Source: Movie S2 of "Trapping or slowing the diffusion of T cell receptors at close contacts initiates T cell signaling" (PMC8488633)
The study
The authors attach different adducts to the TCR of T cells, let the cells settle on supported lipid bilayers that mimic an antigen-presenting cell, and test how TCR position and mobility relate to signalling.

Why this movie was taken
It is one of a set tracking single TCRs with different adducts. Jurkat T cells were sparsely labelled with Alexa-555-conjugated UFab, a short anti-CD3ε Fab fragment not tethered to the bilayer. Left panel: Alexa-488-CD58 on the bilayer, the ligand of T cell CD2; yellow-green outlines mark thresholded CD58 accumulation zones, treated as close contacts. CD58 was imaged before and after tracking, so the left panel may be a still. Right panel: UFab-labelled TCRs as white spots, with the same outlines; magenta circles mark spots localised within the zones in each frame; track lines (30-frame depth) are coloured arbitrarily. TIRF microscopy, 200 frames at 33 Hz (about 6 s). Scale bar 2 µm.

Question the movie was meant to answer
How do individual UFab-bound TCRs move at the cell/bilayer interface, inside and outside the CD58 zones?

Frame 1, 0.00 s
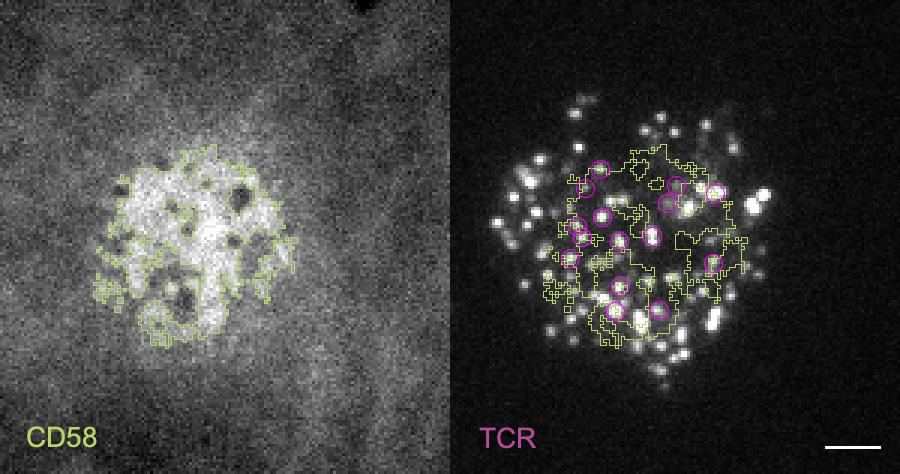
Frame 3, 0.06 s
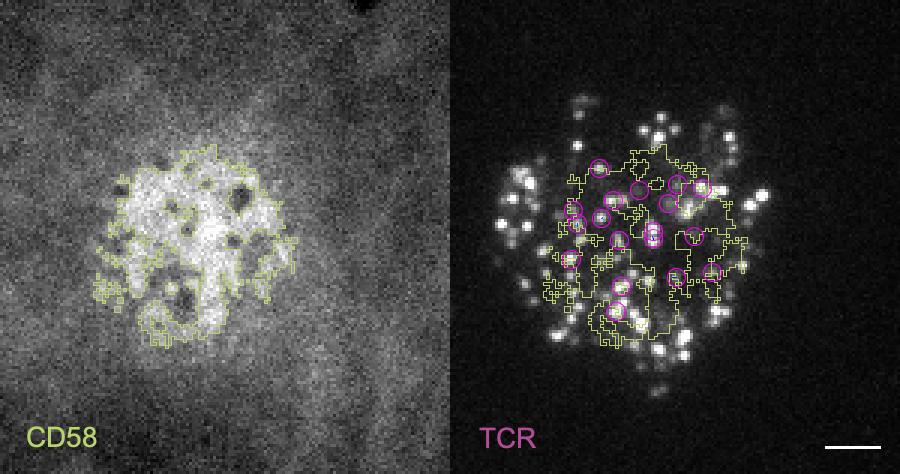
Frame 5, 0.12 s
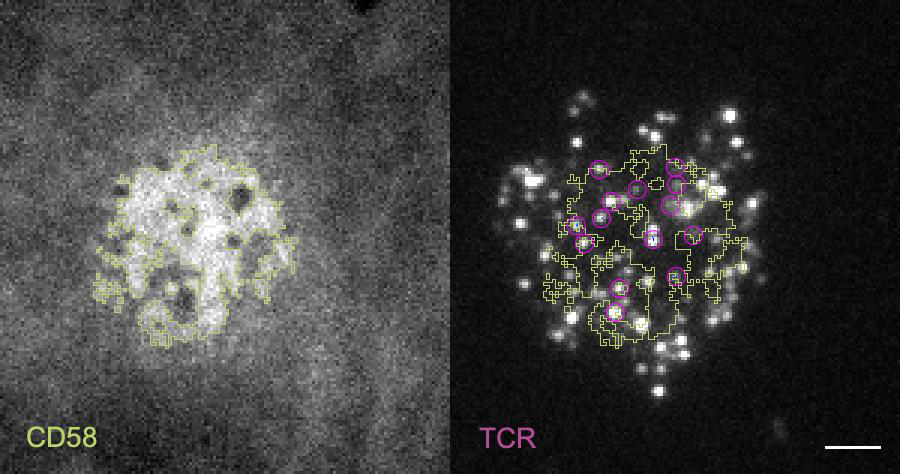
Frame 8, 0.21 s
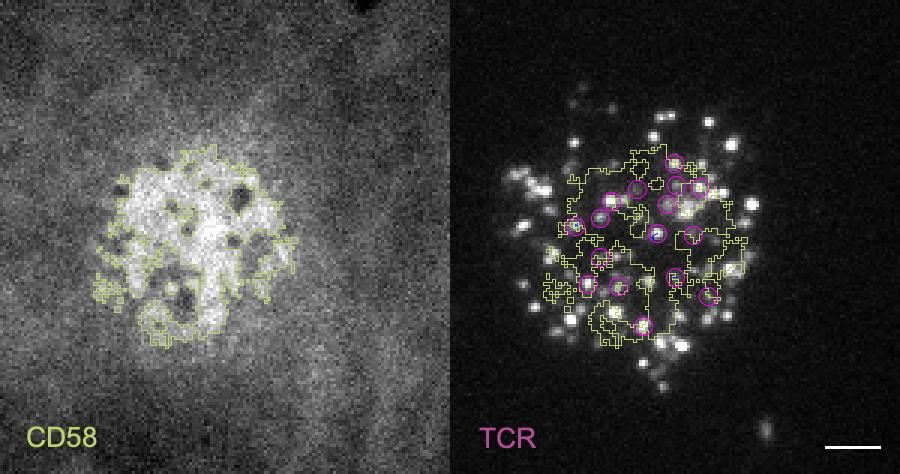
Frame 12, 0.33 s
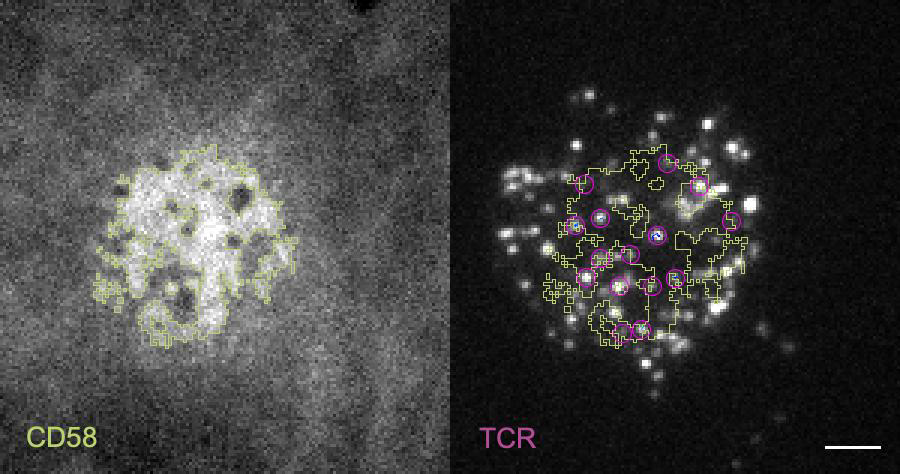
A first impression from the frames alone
Persistent TCR sites appear to line the edges of CD58 gaps. Seen: most long-lived or recurrent sites sit at or near an outline: next to the upper gap, at both ends of the elongated gap, at the tip of the lateral gap, on the inner rim of the lower gap, and at the contact's lower and upper lateral edges. Few lie deep in uninterrupted CD58-rich membrane. Inference: the step in membrane spacing or curvature at a gap edge, or an actin structure that makes the gap, may hold receptors. That would put slow TCRs where CD45-rich and CD45-poor membrane would meet, if gaps keep CD45. The outline is ragged, so much of the zone lies near an edge and chance could suffice. CD58 may also not have been imaged during tracking.

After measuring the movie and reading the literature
Slow receptors do not clearly line gap edges
In one T cell, long-lasting receptor spots lie no closer to the ragged edge of the adhesion zone than chance predicts; a weak tendency to lie within about 0.3 micrometres of enclosed gaps remains unresolved.

The reader saw long-lived UFab-labelled receptors beside the outlines of CD58-poor gaps and proposed that gap edges hold them. The decisive limit comes first: this is one cell, and no other movie offers a gap-rich, sparsely labelled repeat.

The CD58 panel is one still, averaged from before and after tracking. I rebuilt the zone on the camera grid and re-tracked the receptors. The outline is so ragged that 11 of 22 slow sites fall within one pixel of it, and 49% of random positions do too. Their mean distance is 1.29 px; random positions give 1.41 px (p=0.35) and mobile receptors 1.21 px. Eight detector settings agree. Synthetic edge-held sites were nearly always found, and in 79% of runs when only half were on edges.

The claim concerns gaps, so I also tested gap edges alone. These results partly go against my reading. Slow sites were nearer to gaps than uniform random positions in most of twelve definitions (p=0.011-0.09). Matching for distance to the contact boundary weakened this to a family p of 0.22, but the contrast with short tracks (0.016) and fast tracks (<0.001) remained. The contrast is not a lining: within one pixel of a gap edge the slow sites match expectation in all six definitions counted, for instance 3 of 22 with 2.8 expected. Within two pixels there is a modest excess, for instance 9 of 22 with 6.1 expected (p=0.125), reaching p=0.006 in one definition. Part is regional, because slow sites favour the upper half of the contact, though a restricted test there still gave p=0.021. A stricter CD58 contour also gave p=0.006, falling to 0.04-0.39 after sweep correction. A colour shift does not rescue sharp edge lining (p=0.053).

Gap rims are not required for slowness: 18 of 47 slow tracks lie more than half a micrometre outside any CD58 edge. Movie S1 shows no edge preference against random positions (p=0.52), though p=0.03 against short tracks; S3 and S4 have too few sites. Dense UFab label in S6 shows no raw brightness at rims (0 of 16 frames), with a filter-dependent hint.

The paper reports slowing inside CD58 zones but, in what I read, no edge analysis. The nearest other work, phosphorylated receptors at cluster edges near CD45 (PMC5821895), measures something else. Seen: proximity to outlines. Untested: cause, actin, CD45 and curvature. Lining of edges is not established; a weak gap-vicinity preference, about one in four, is not excluded.

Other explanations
1. Real weak preference for the vicinity of gaps (0.2-0.3 um), about 25%. For: checks and the stricter contour. Against: boundary-matched family p=0.22; no excess at 1 px; one cell, tests added after the first null, overlapping definitions.
2. Sharp edge trapping blurred by colour misregistration or CD58 movement, about 7%. For: shifting by (+1,+2) px gives 1.21 px. Against: random sets given the same choice of shifts leave p=0.053; 1.5 px jitter is still detected in 89-97% of runs if all sites are on edges.
3. Membrane step, curvature or actin holding TCRs where CD45 meets TCR, at most 3%: none of these was imaged in this movie, and edge enrichment itself is not established.

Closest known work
Nearest opened: PMC8488633 (source): same movie; reports slower UFab-TCR in CD58 zones, not at edges. PMC5821895 (opened, passages): TCR phosphorylation enriched at TCR cluster edges near, yet separated from, CD45; differs because it measures phosphorylation in fixed cells on antibody-coated glass. PMC10036606 (opened, passages): CD2-stabilised close contacts exclude CD45 and enrich TCR; no edge trapping in the passages read. PMC5539329 and PMC8222282 seen as abstracts only. Nothing is left as an established new result; only the untested gap-vicinity hint.

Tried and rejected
Slow cut-offs 0.9, 1.15, 1.5 px and occupancy-defined sites; uniform, rotated, mobile, short-track and fast-track nulls; six then eleven CD58 contours; cleaned mask; registration scan; CD58 gradient and intensity. My first gap-only set was partly hand-drawn and omitted the large upper gap; p=0.021/0.035, or 0.16/0.29 with a looser cut-off. Replaced by 12 automatic definitions (11 include that gap), then boundary matching and counts. Short tracks themselves gave a placebo p from 0.003 to 0.999 across definitions, so gap-only p values depend strongly on definition.

